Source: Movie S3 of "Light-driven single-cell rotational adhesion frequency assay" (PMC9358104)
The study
The authors use two focused lasers to hold a single cell close to a ligand-coated surface and apply a torque meant to turn it out of plane, and use its motion to study binding between cell-surface receptors and the ligands. A 785 nm beam traps the cell; a 532 nm beam heats a light-absorbing gold-coated glass substrate.

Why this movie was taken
It is one of several example recordings of a targeted cell under the working lasers. It belongs to the experiments with yeast cells, whose surface mannosides can bind concanavalin A fixed on the substrate. The strain is not stated for this movie (probably S. cerevisiae). Single panel, label-free optical microscopy with a colour camera and 100x oil objective; no fluorescent marker. The small yellow spot is not explained; it is probably laser light. The printed clock runs from 00:001 to 39:961, apparently seconds:milliseconds, so about 40 s. Scale bar 5 µm.

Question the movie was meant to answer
How does the trapped cell move, if at all, over time near the coated surface?

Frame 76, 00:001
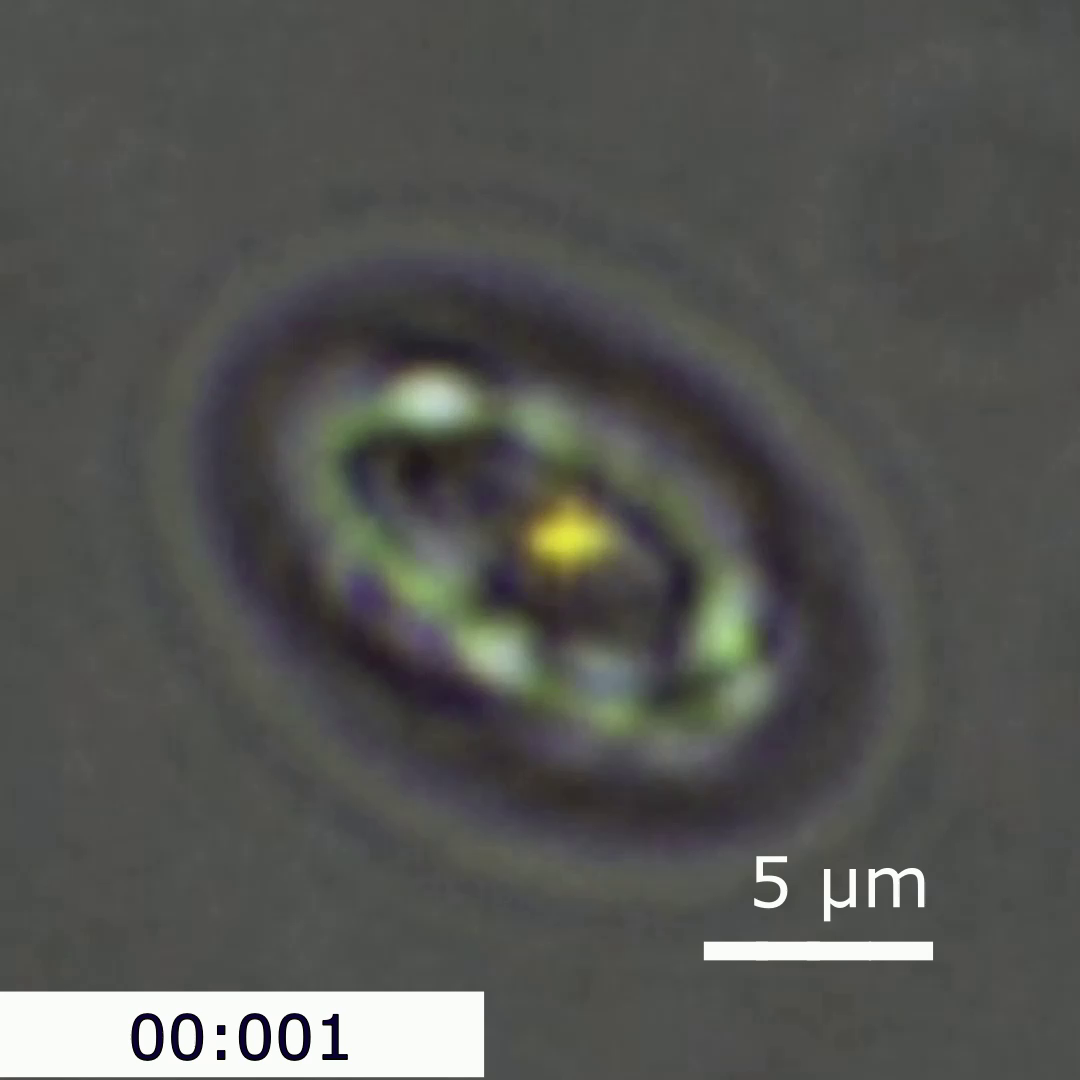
A single yeast cell is held by light just above a surface its wall could stick to. Its stiff wall carries an outer coat of mannoproteins, whose mannosides are the receptors here; concanavalin A, a lectin fixed on the gold-coated substrate, is their ligand. Yeast has no flagella and does not crawl, so any turning over 40 s should come from outside: laser torque, heat-driven flow and Brownian motion, opposed by viscous drag and any lectin-mannose bonds. Each bond is weak and reversible, but several together could tether the wall, so pauses or arrest during rotation would be the readout of adhesion.

At the start the cell lies with its long axis oblique in the image plane, showing an elongated profile. The refractile body is roughly 11-12 µm long, large for S. cerevisiae, though defocus fringes blur the true wall position. Contrast comes from refractive index: the darker central regions are probably vacuole or other organelles, and the bright peripheral bodies may be lipid droplets or dense granules, partly shaped by diffraction. No separate bud is clear. The probable laser spot falls near the cell's middle, consistent with trapping there. One frame cannot show whether the cell is turning or already bound; the uneven internal landmarks will help tell.

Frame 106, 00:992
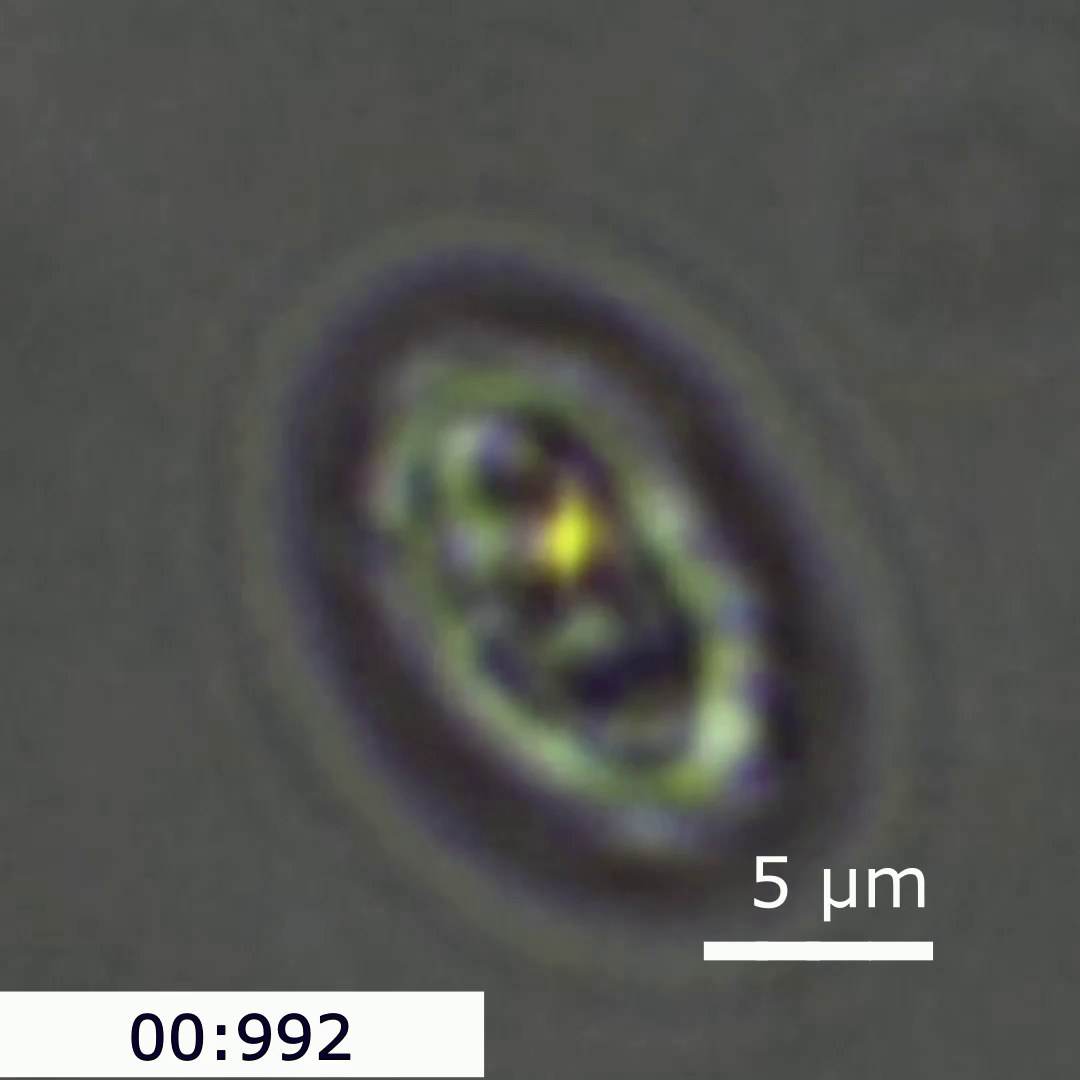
The yeast cell is free to turn: it is rolling about its long axis, out of the image plane, as the two-laser torque is meant to make it do. Its profile stays elongated while bright bodies and dark regions change places inside, and by 00:791 the starting pattern is nearly restored; the 00:992 view likewise resembles the one at 00:190. That recurrence suggests one roll in about 0.8 s. Organelle traffic would hardly rebuild the same arrangement so quickly, so rigid rotation of the whole cell fits best.

At this scale viscosity stops motion almost at once when torque ceases, so steady rolling needs continuous drive, well beyond Brownian turning. With a radius of roughly 3 µm, the wall moves at about 20-25 µm/s, probably leaving each mannoside little time near concanavalin A. No lasting tether holds the cell, though brief bonds remain possible. The long axis also swings about 20° in plane, probably from a weaker off-axis torque or flow.

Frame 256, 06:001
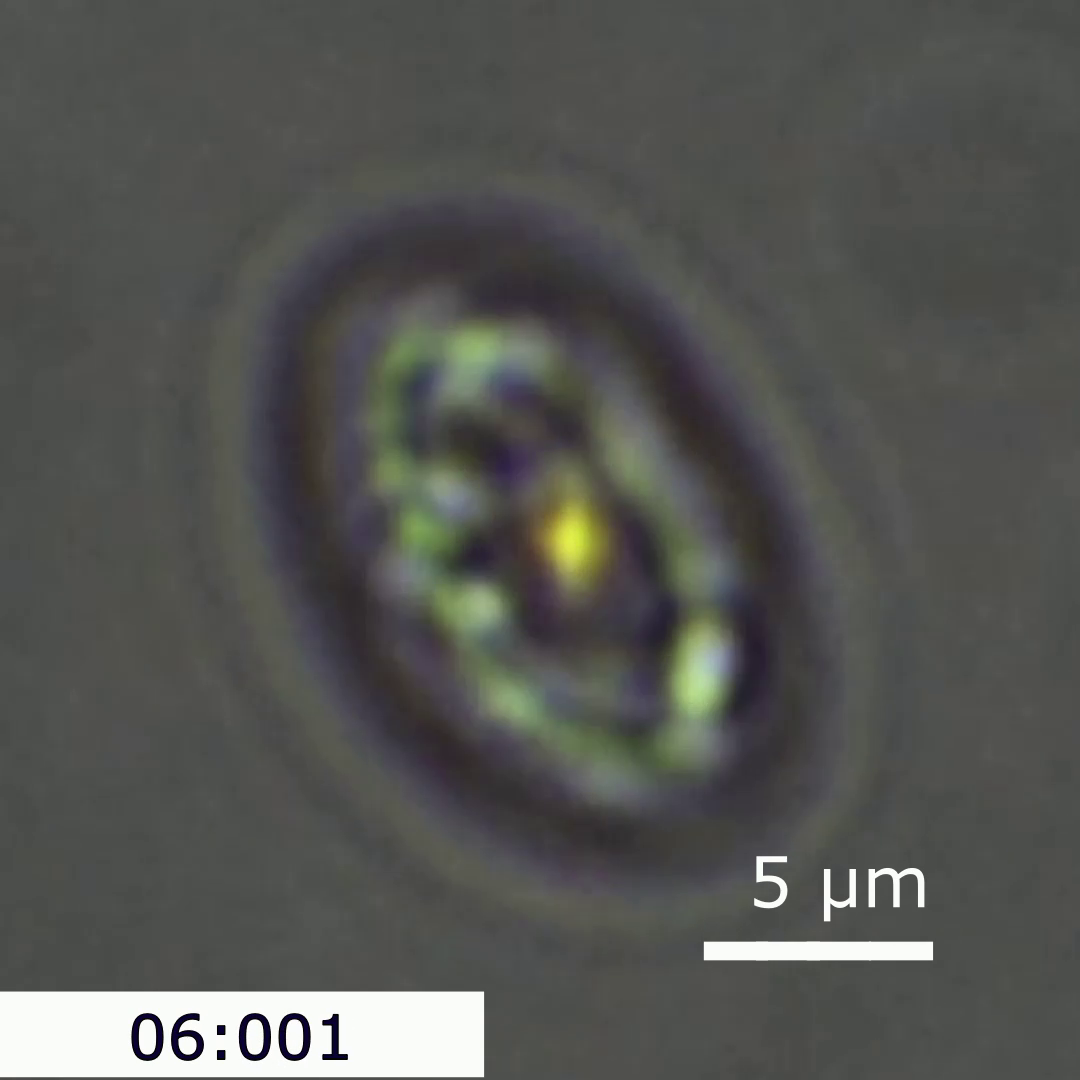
The yeast cell keeps rolling out of plane at a steady rate, with no pause between 01:0 and 06:0. The same sequence of faces returns every 0.73-0.74 s: the bright body near the upper pole, probably a lipid droplet or dense granule, crosses the pole and the flank granules pass from one side to the other, always in the same order. That makes about seven full turns in 5 s, so views taken about 0.8 s apart show only slightly different faces and can look like a pause although the cell never stops.

Such regular turning means a nearly constant torque balanced by viscous drag. In this type of set-up, a heated gold-coated substrate drives a thermo-osmotic flow that powers out-of-plane turning, at about 1 turn per second at the powers reported [PMC10189788], a similar rate. Any mannose-concanavalin A bonds formed in this interval were too few or too short-lived to stop the wall visibly. The cell's centre wobbles by a few tenths of a micrometre once per roll, which suggests an uneven cell turning in the trap, and its long axis wanders by roughly 10-15° in plane.

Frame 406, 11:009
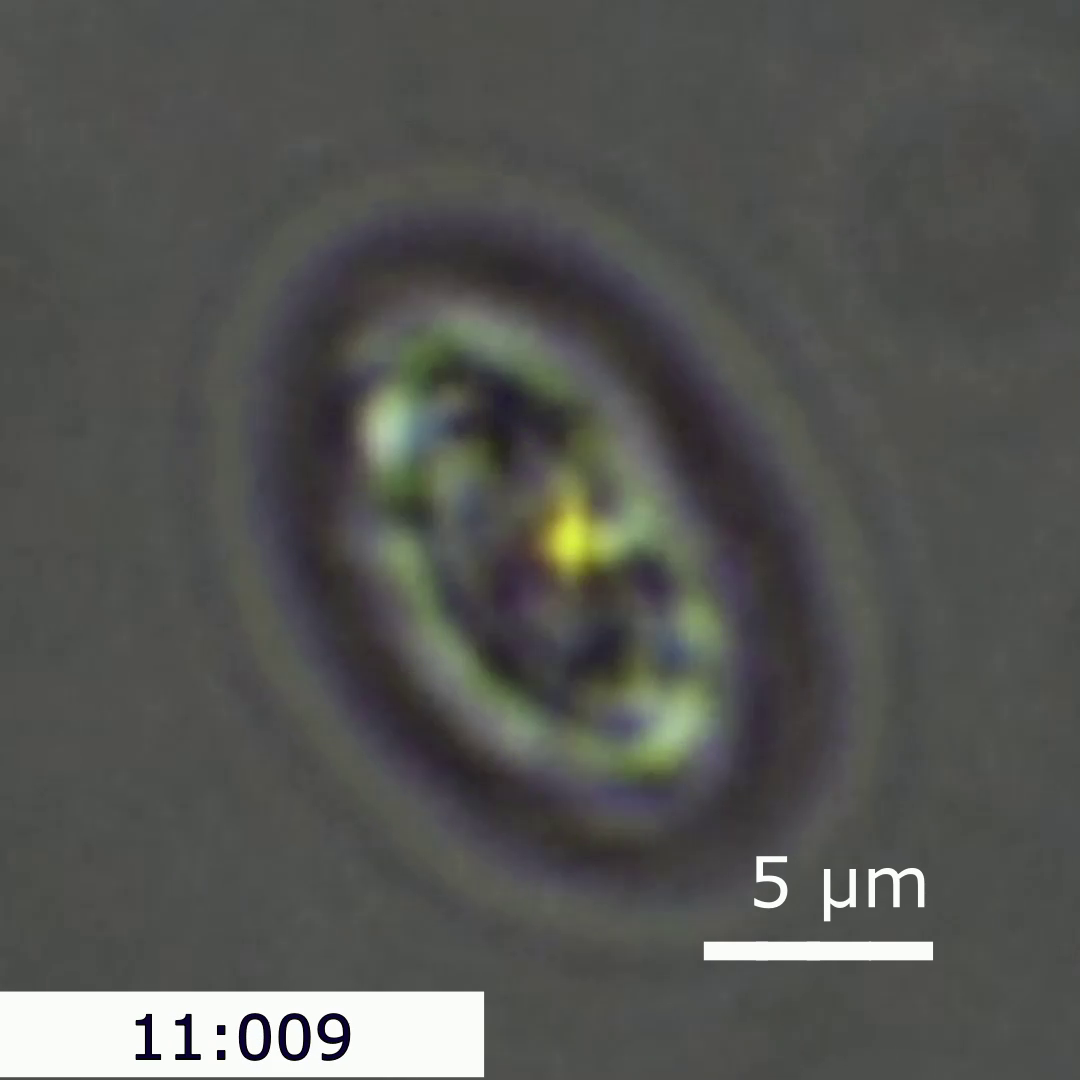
The yeast cell goes on rolling about its long axis at the earlier rate, but now it halts twice for an instant. It makes about six turns in these 5 s. Near 07:6-07:8 rolling stops for 0.2-0.3 s with a small granule inside one flank and a bright body on the other, then resumes in the same direction. Near 09:9-10:1 it stops again for a similar time, at nearly the same face, within roughly 20° of roll. In both cases rolling afterwards returns at once to about one turn per 0.7 s, so the drive itself appears unchanged.

During the first halt the long axis still swings about 7° in plane, so the cell is not rigidly fixed and the stop is specific to the roll.

A few mannose-concanavalin A bonds under one wall patch could catch the cell and break under torque within a fraction of a second. Recurrence at almost one face would fit a stickier or more protruding patch, but a small optical or shape-dependent barrier at that angle would look similar; on most turns the cell passes it without stopping.

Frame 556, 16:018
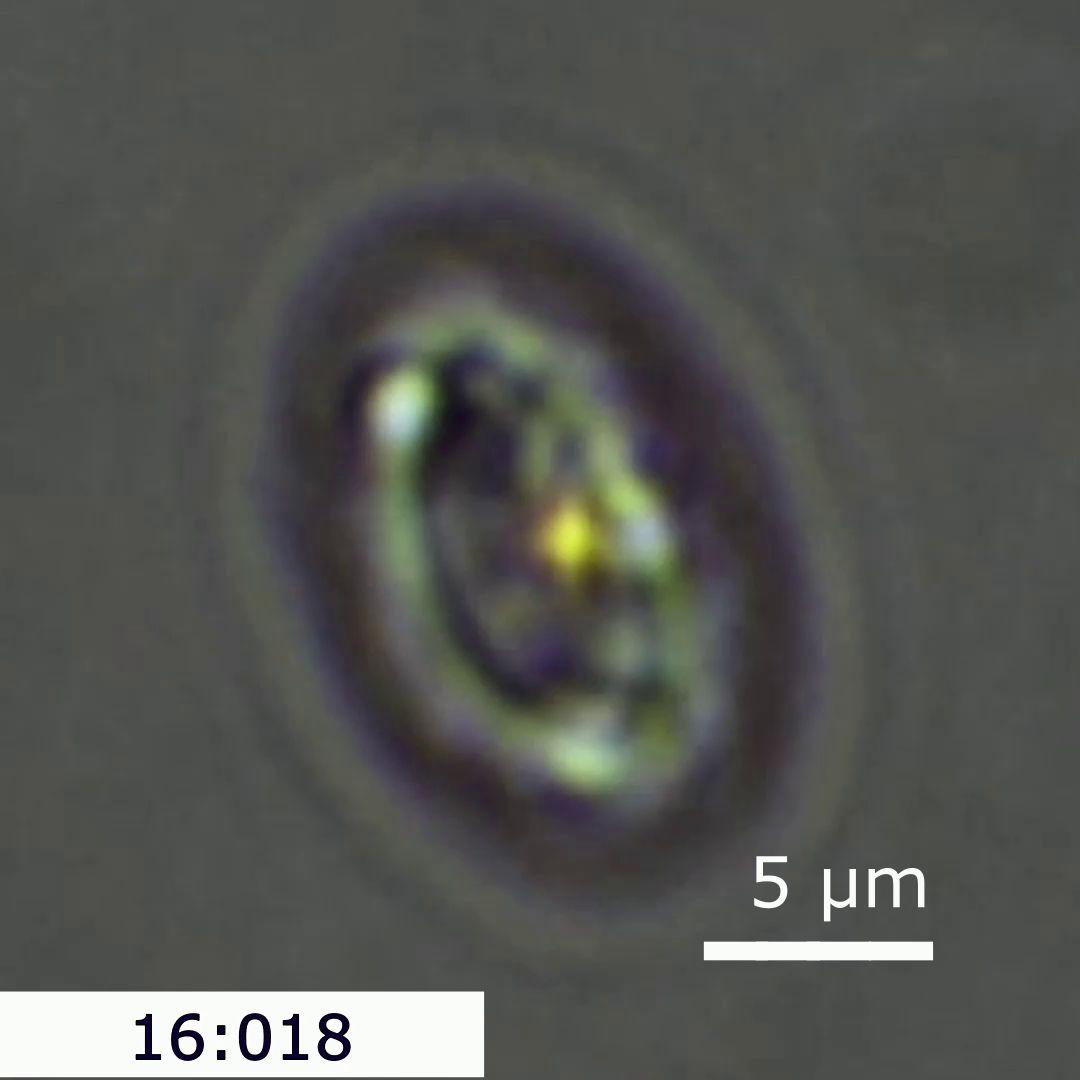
The yeast cell makes its first real stop: rolling halts at about 14:5, stays arrested for 0.9 s, and restarts by 15:5. Until then it completes a little over four turns at the usual 0.74 s each, with one hesitation of about 0.1 s near 14:1. During the stop a bright body lies just inside the upper pole and others cluster at the lower pole. The long axis stays within about 2° and the granules do not shift. Rolling then resumes in the same direction and at the same pace.

At this scale the cell should stop within microseconds if torque vanishes and turn again as soon as it returns, so a stop this abrupt means either a brief loss of drive or a resistance that rose to match it. A small cluster of mannose-concanavalin A bonds that holds for about a second and then fails would do this. The face differs from the one in both earlier brief halts, by roughly a third of a turn, so one sticky patch or one preferred angle does not explain every stop. The organelles keep their relative positions as the cell turns, so it moves as a rigid body.

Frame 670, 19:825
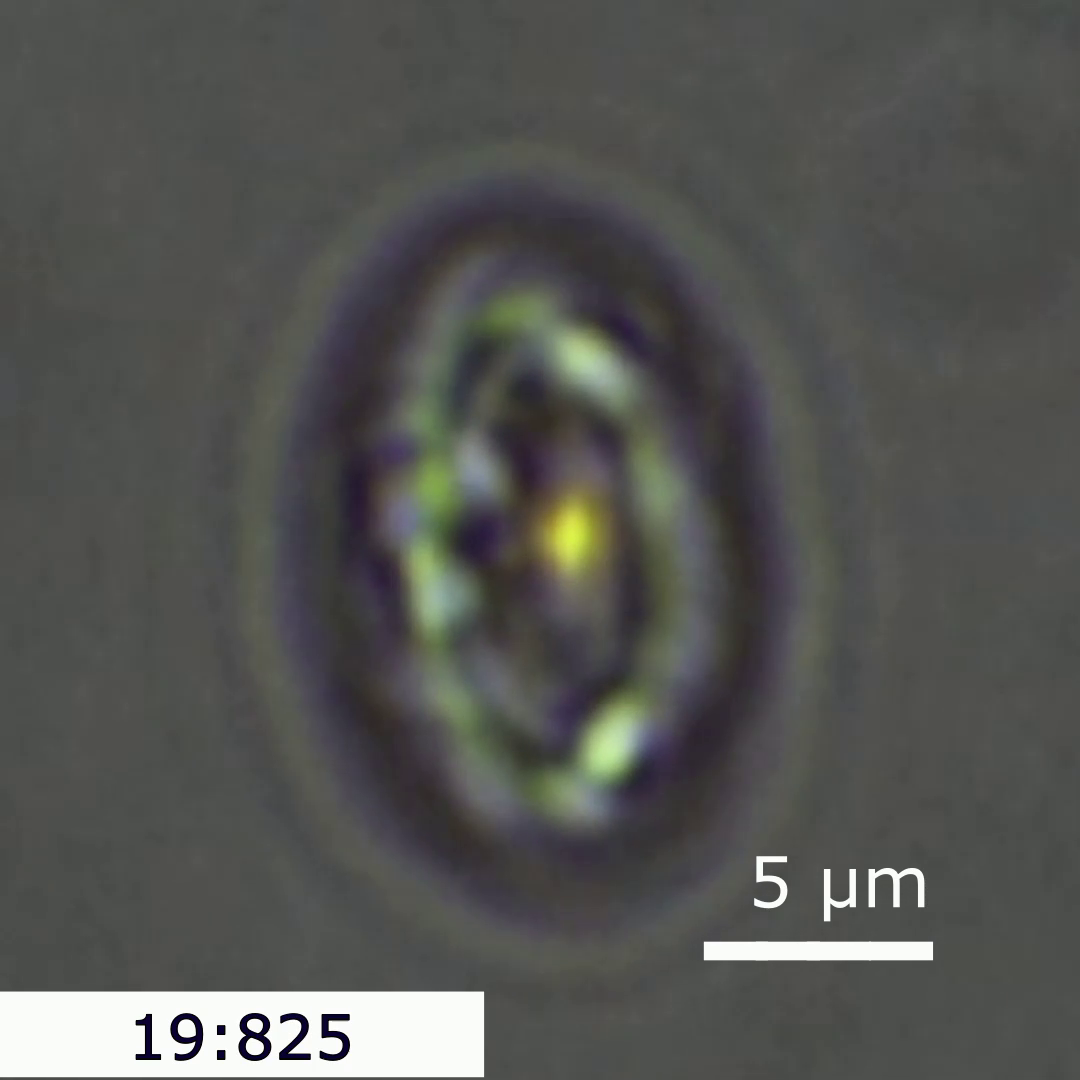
The yeast cell rolls for another two and a half turns, then stops at 18:2 and starts to swivel in plane instead. Before stopping it hesitates twice: for about 0.1 s near 16:7, and for about 0.2 s near 17:3, when bright bodies sit at both poles and granules line one flank. It then makes one more roll in about 0.8 s and arrests at almost that same face, which persists to 19:825. The brief catch and the later stop at one wall position fit a weak contact followed by a firmer one, though a preferred trap orientation would look alike.

Once rolling ends the long axis is no longer steady. It turns about 23° toward upright, more than half of it after 19:223, carrying the granules rigidly. The cell therefore loses one rotation while another continues.

A small patch of mannose-concanavalin A bonds beneath the cell could resist rolling yet let it swivel, whereas widely spread bonds should resist both. A stable orientation in the trap, with weak torque about the beam axis, could also do this, so adhesion remains a guess.

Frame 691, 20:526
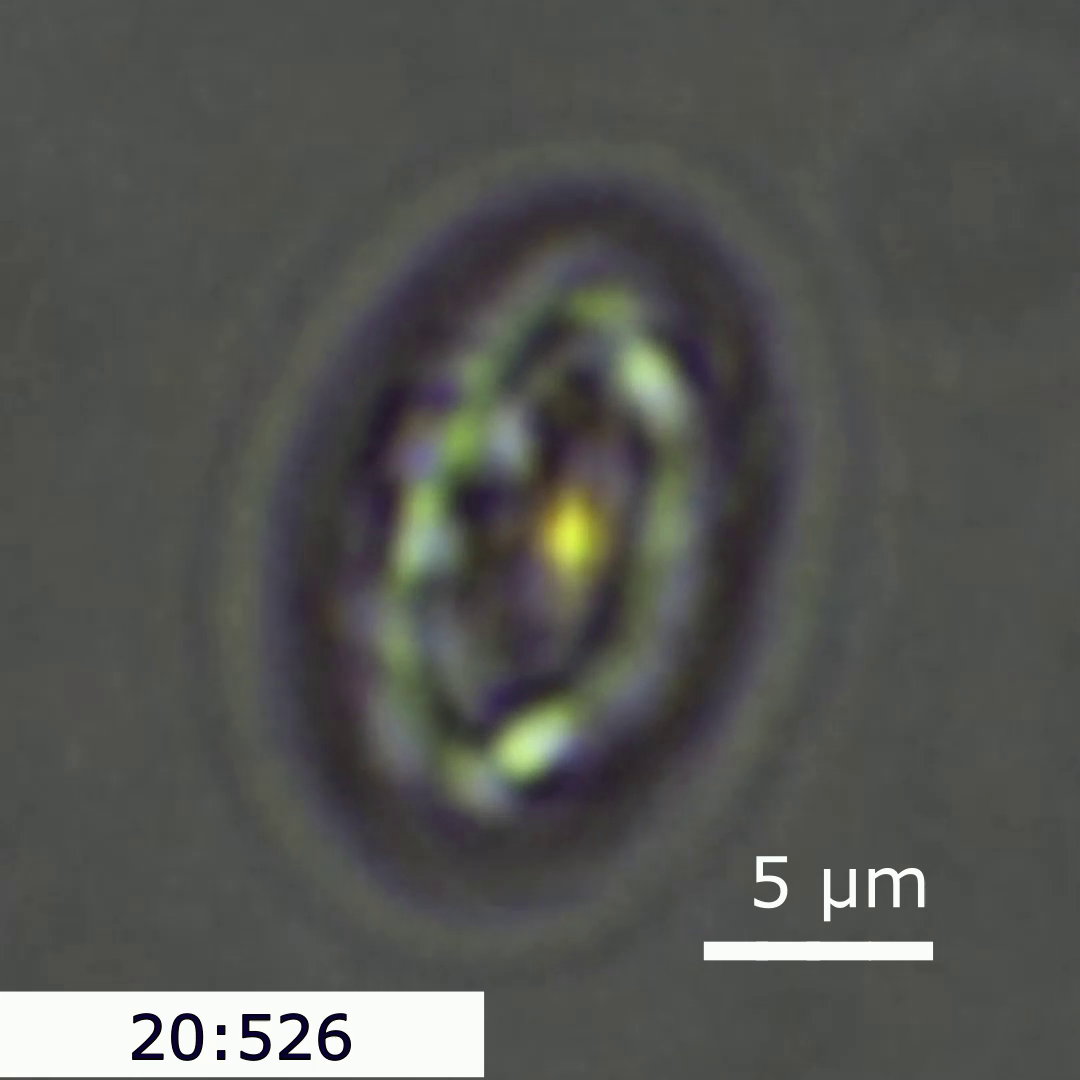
The yeast cell has stopped rolling out of plane and keeps swivelling in plane, turning about 21° in 0.7 s and passing through upright. The two bright polar bodies and the paired flank granules keep their spacing, so the whole cell turns rigidly. The pivot lies within about 0.2 µm of the probable laser spot, although the cell's centre sits 0.8 µm away, so the beam axis is probably the pivot. A steady one-way turn this large exceeds Brownian turning (a few degrees for a cell this size), so torque or heat-driven flow must still act.

The same face at every 0.1 s step, with sharp granules, shows that rolling has truly stopped rather than keeping time with the sampling. Mannose-concanavalin A bonds well away from the beam would have shifted the pivot or resisted the swivel. That leaves a small patch near the beam axis, or no bonds and a stable orientation in the trap; these frames cannot separate them.

